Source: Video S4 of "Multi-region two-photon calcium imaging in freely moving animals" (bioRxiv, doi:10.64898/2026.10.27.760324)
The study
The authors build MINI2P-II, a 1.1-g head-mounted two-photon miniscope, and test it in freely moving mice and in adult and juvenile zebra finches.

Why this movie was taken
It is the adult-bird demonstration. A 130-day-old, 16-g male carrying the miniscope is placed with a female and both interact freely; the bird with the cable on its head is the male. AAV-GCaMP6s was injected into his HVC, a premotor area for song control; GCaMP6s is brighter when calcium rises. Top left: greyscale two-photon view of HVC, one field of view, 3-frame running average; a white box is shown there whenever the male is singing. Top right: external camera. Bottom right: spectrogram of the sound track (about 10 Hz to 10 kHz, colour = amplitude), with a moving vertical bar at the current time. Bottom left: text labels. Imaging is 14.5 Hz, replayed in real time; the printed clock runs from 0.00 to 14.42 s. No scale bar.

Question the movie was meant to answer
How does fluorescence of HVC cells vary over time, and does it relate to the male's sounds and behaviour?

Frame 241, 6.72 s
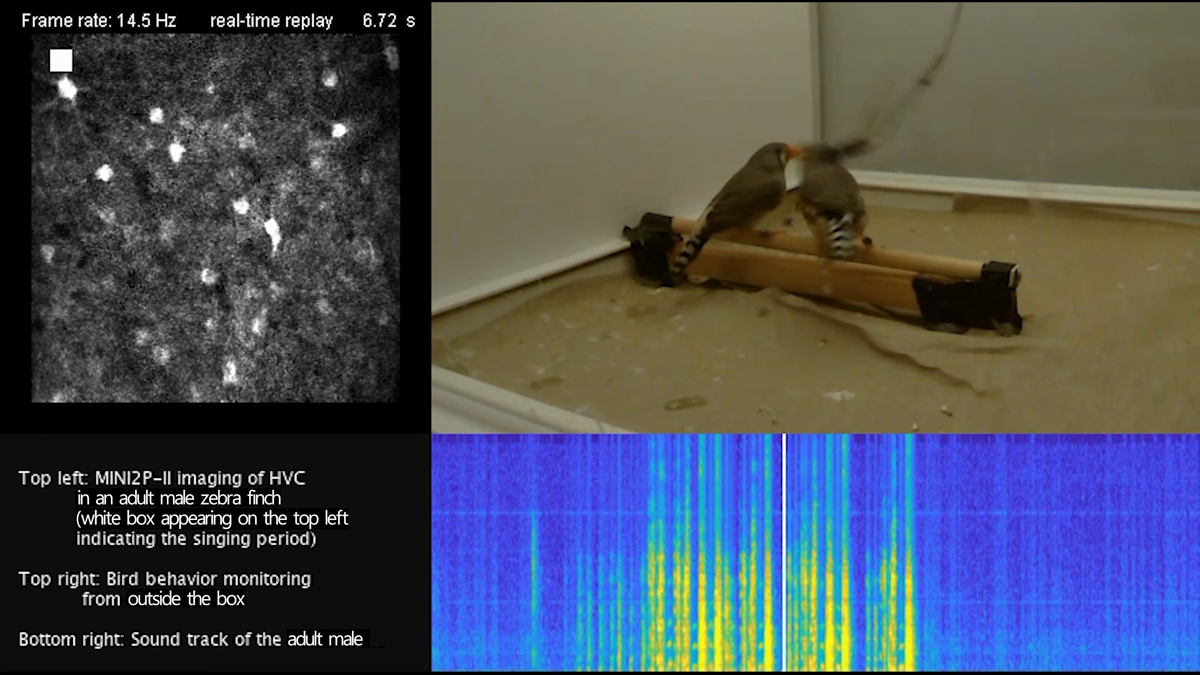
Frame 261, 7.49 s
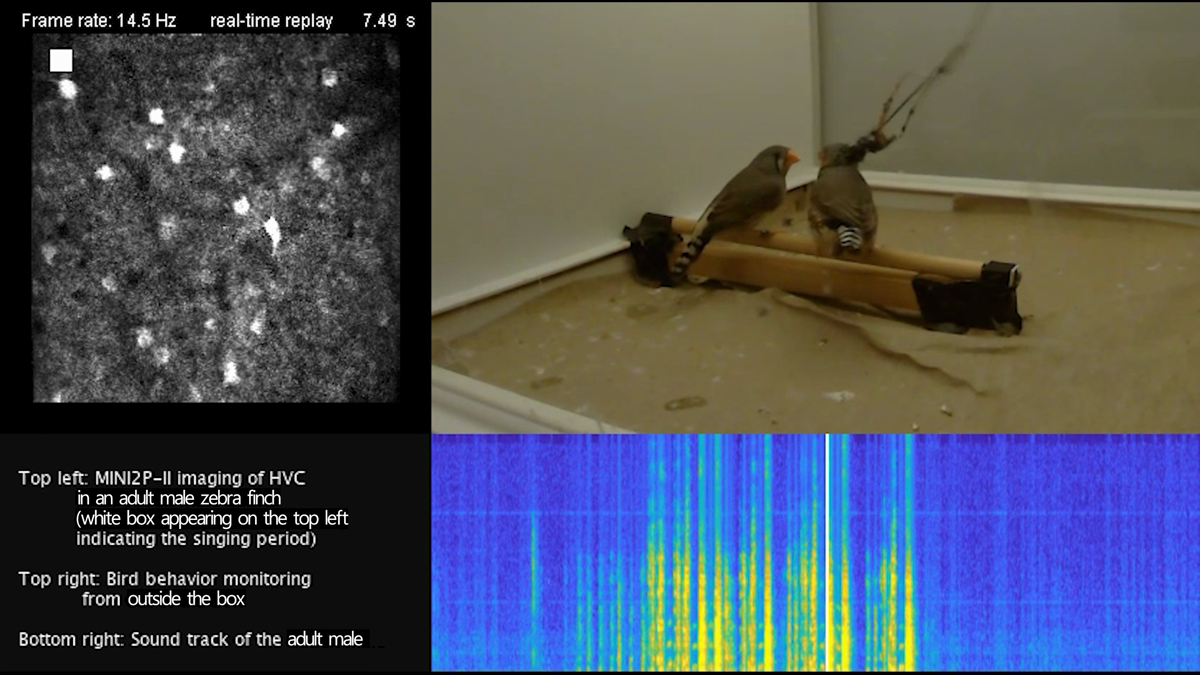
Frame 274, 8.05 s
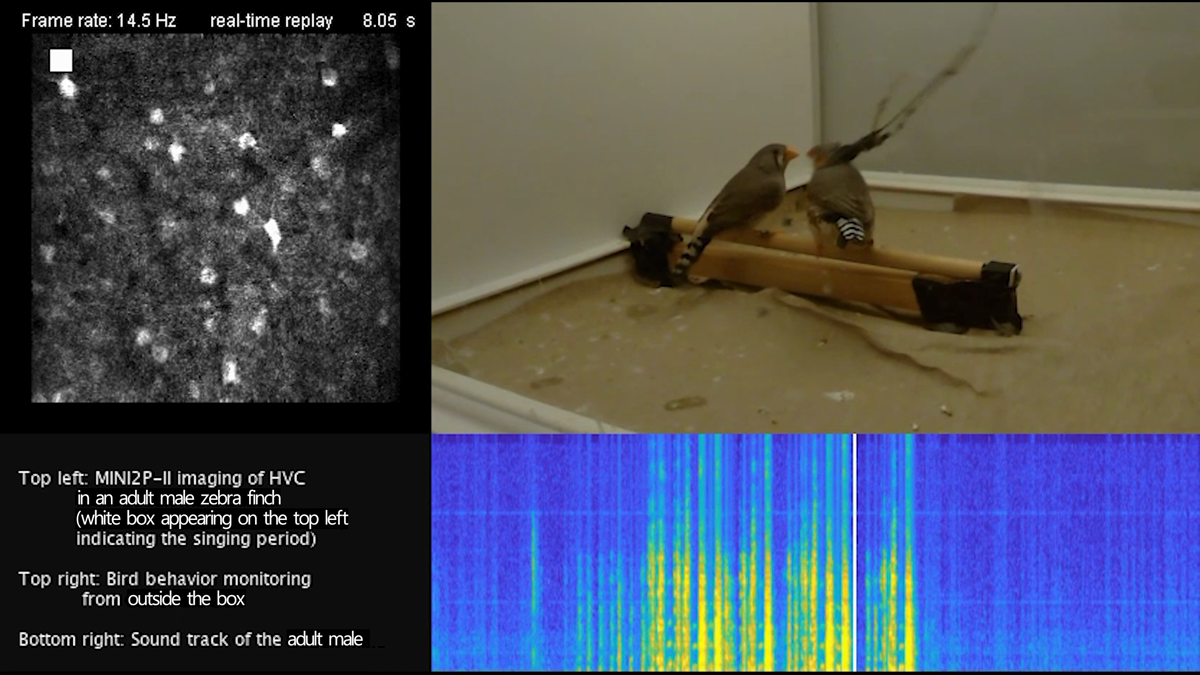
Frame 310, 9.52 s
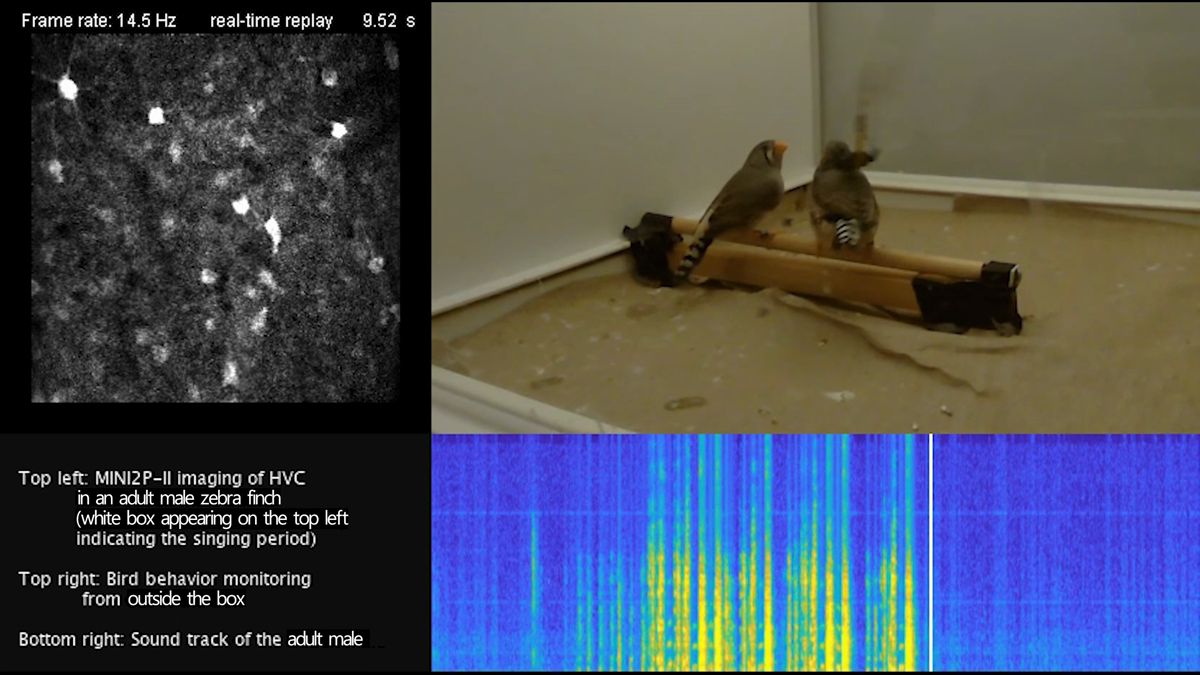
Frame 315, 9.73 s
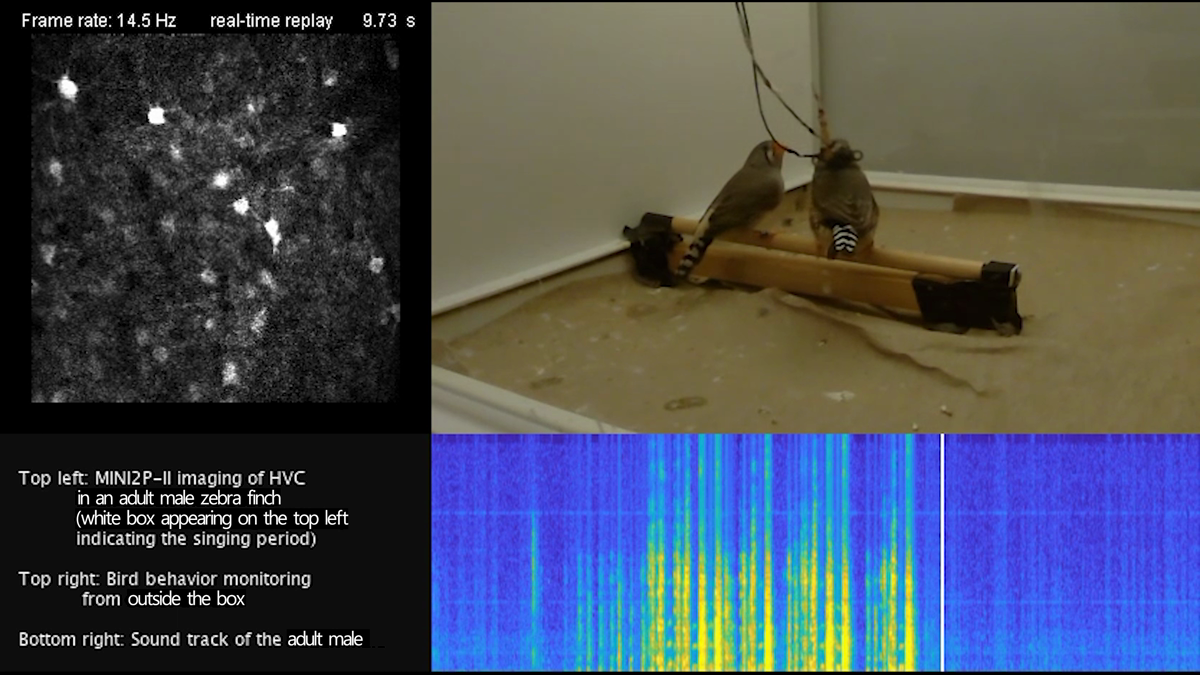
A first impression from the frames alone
Two cells fire when sound stops, apparently following the pause and not a fixed motif phase. Frames: both rise near 6.6, 8.0 and 9.3 s, each at a break in sound, as the diffuse background drops. They are not evident near 5.4-5.7 s, where one song element ran into the next without a clear pause. Their lag after the preceding loud syllable varies (roughly 0.25-0.6 s), while their relation to the pause is steadier. Inference: they may report termination, or release from song-time inhibition, rather than one moment of the motif. Only three events are available, and the falling background also increases ring contrast.

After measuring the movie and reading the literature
Songbird neurons light up before the pause
In one singing zebra finch, two song-area neurons (and a weaker third) brightened strongly at three of three last loud syllables before a pause and little or not at all at three of three loud syllables followed by more song; in the main two the rise started as that last syllable began, before the silence.

Two limits come first. The paper, as far as I could find, does not say how sound was synchronised to imaging, and the syllables cannot be typed securely from a rendered spectrogram. A sound that coincides with the male's jump suggests agreement to about 0.1 s, if the jump made it.

HVC drives zebra finch song, and its projection neurons typically fire at set moments of the motif (established knowledge). The first reader saw two cells light up when sound stopped. The cells and events are real, but the timing is different.

Both cells rise at 3 of 3 events, by 83-114 grey levels (K1) and 82-90 (K2), while 0 of 300 random discs rose by more than 40 at all three. The raw signal rises as well and the image is steady, so falling background is not the cause. In 6 of 6 cell-events the 10% rise lies within 0.05 s of the onset of the last loud syllable, 0.17-0.24 s before sound ends. Only the peak falls in the break, as expected for a slow indicator. A reaction to silence is therefore unlikely for these two cells.

The song has six loud syllables. Three precede pauses and evoke large rises; three are followed by more song and evoke little. Correcting for decay does not change this. K2 is not silent at the non-terminal ones: 18, 8 and 23 grey levels. A third cell shows the same selectivity but rises later, close to sound end, so the early start is claimed for two cells only.

In motifs 2 and 4 the single loud syllable follows the same kind of note as the first loud syllable of motifs 1 and 3. Like history with a different ending gives a different response, which suggests that the coming phrase end matters. That is inference from three pauses in one bird. A distinct syllable plus recruitment after motif 1, seen in another cell, would also fit. Mechanism, cell type and respiration are untested.

The paper reports that HVC is active in song. Fig. 6F-ii plots three-peaked traces at these times without comment, and Fig. 6F-iii shows a possible single rise near the end of a second song. The juvenile movie offers no matched song.

The nearest paper opened, PMC6592689, already describes HVC cells at song endings. What remains is the comparison of like syllables with and without a pause inside one bout. The original audio and the 121 traces would decide it.

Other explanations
1. Reaction to sound offset, or release from song-time inhibition at offset. Against: K1 and K2 rise 0.17-0.24 s before sound ends in 6 of 6 cell-events and the annulus is still high. The jump check makes a large synchrony error less likely. For: C3 half-rise is only 0.01-0.08 s before the end, and the weak (62,312) reaches it near or after the end, so it is not excluded for those. For K1/K2 about 0.07. Disinhibition beginning earlier is untested.

2. The terminal loud syllable is a different syllable type. For: m3L2 and m4L match at r about 0.98, and at one threshold terminal syllables last 0.117-0.123 s against 0.139-0.143 s for m1L1/m3L1. Against: no such split at other thresholds; m2L matches m1L1 equally (0.98); preceding notes put m2L and m4L in the first-loud slot; m1L2 (0.119 s) evokes almost nothing. Alone about 0.15.

3. Rival 2 plus recruitment over the bout (cells not yet engaged in motif 1). For: the upper-left cell and partly the right-hand cell reach a high state only from about 6.6 s. Against: (360,250) responds fully in motif 1; K1 gave nothing at 7.51 s. It explains all events; about 0.3.

4. Ring contrast, motion, or focus: rejected (raw rise, shift <=0.2 px, random discs).

5. Movement, respiration, or auditory feedback: feedback is unlikely to start the rise, which begins at syllable onset; movement and respiration were not tested against these cells.

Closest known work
NEAREST, passages read: PMC6592689 (eLife 2019). HVC calcium imaging in zebra finch; cells at the beginning and ending of song sequences, and peri-song cells. Same: cells tied to song ending. Differs: in the passages read, post-song activity is defined after the last syllable with at least 5 s free of song. What is left as new: like loud syllables compared with and without a pause INSIDE one bout, in 2 cells plus a weaker third.

PMC12247668 (bioRxiv 2025; passages read). HVC excitation truncates and restarts song; Uva inhibition raises bout terminations. Same: song continuation and ending. Differs: perturbation; no phrase-final cells in the passages read.

PMC11026095 (eLife 2024; passages read). States that HVC activity in Bengalese finches (Fujimoto 2011) and canaries (Cohen 2020) reflects sequential context. Same: context-dependent HVC activity. Differs: other species. Fujimoto and Cohen not opened (a check failed).

PMC13299593 / PMC11118566 (abstracts only). Post-inhibitory rebound in Area X-projecting cells, a possible mechanism, untested here.

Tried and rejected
Ring contrast, motion, focus. Fixed lag from the first loud syllable of every motif: K1 silent at 7.51 s. Response hidden under a decaying transient: decay correction leaves K1 at 0-6 and K2 at 27-32 for 7.51 s. Equal locking in all four motifs: best ROI 27 grey levels, above a shuffled maximum of 14 from only 14 shuffles. Only-non-terminal cells: best 19 grey levels, and that cell responds to terminal ones too. Syllable typing by core spectrum inconclusive, by duration threshold-dependent. Whole-frame video motion against sound gave no usable synchrony peak (best r -0.31).

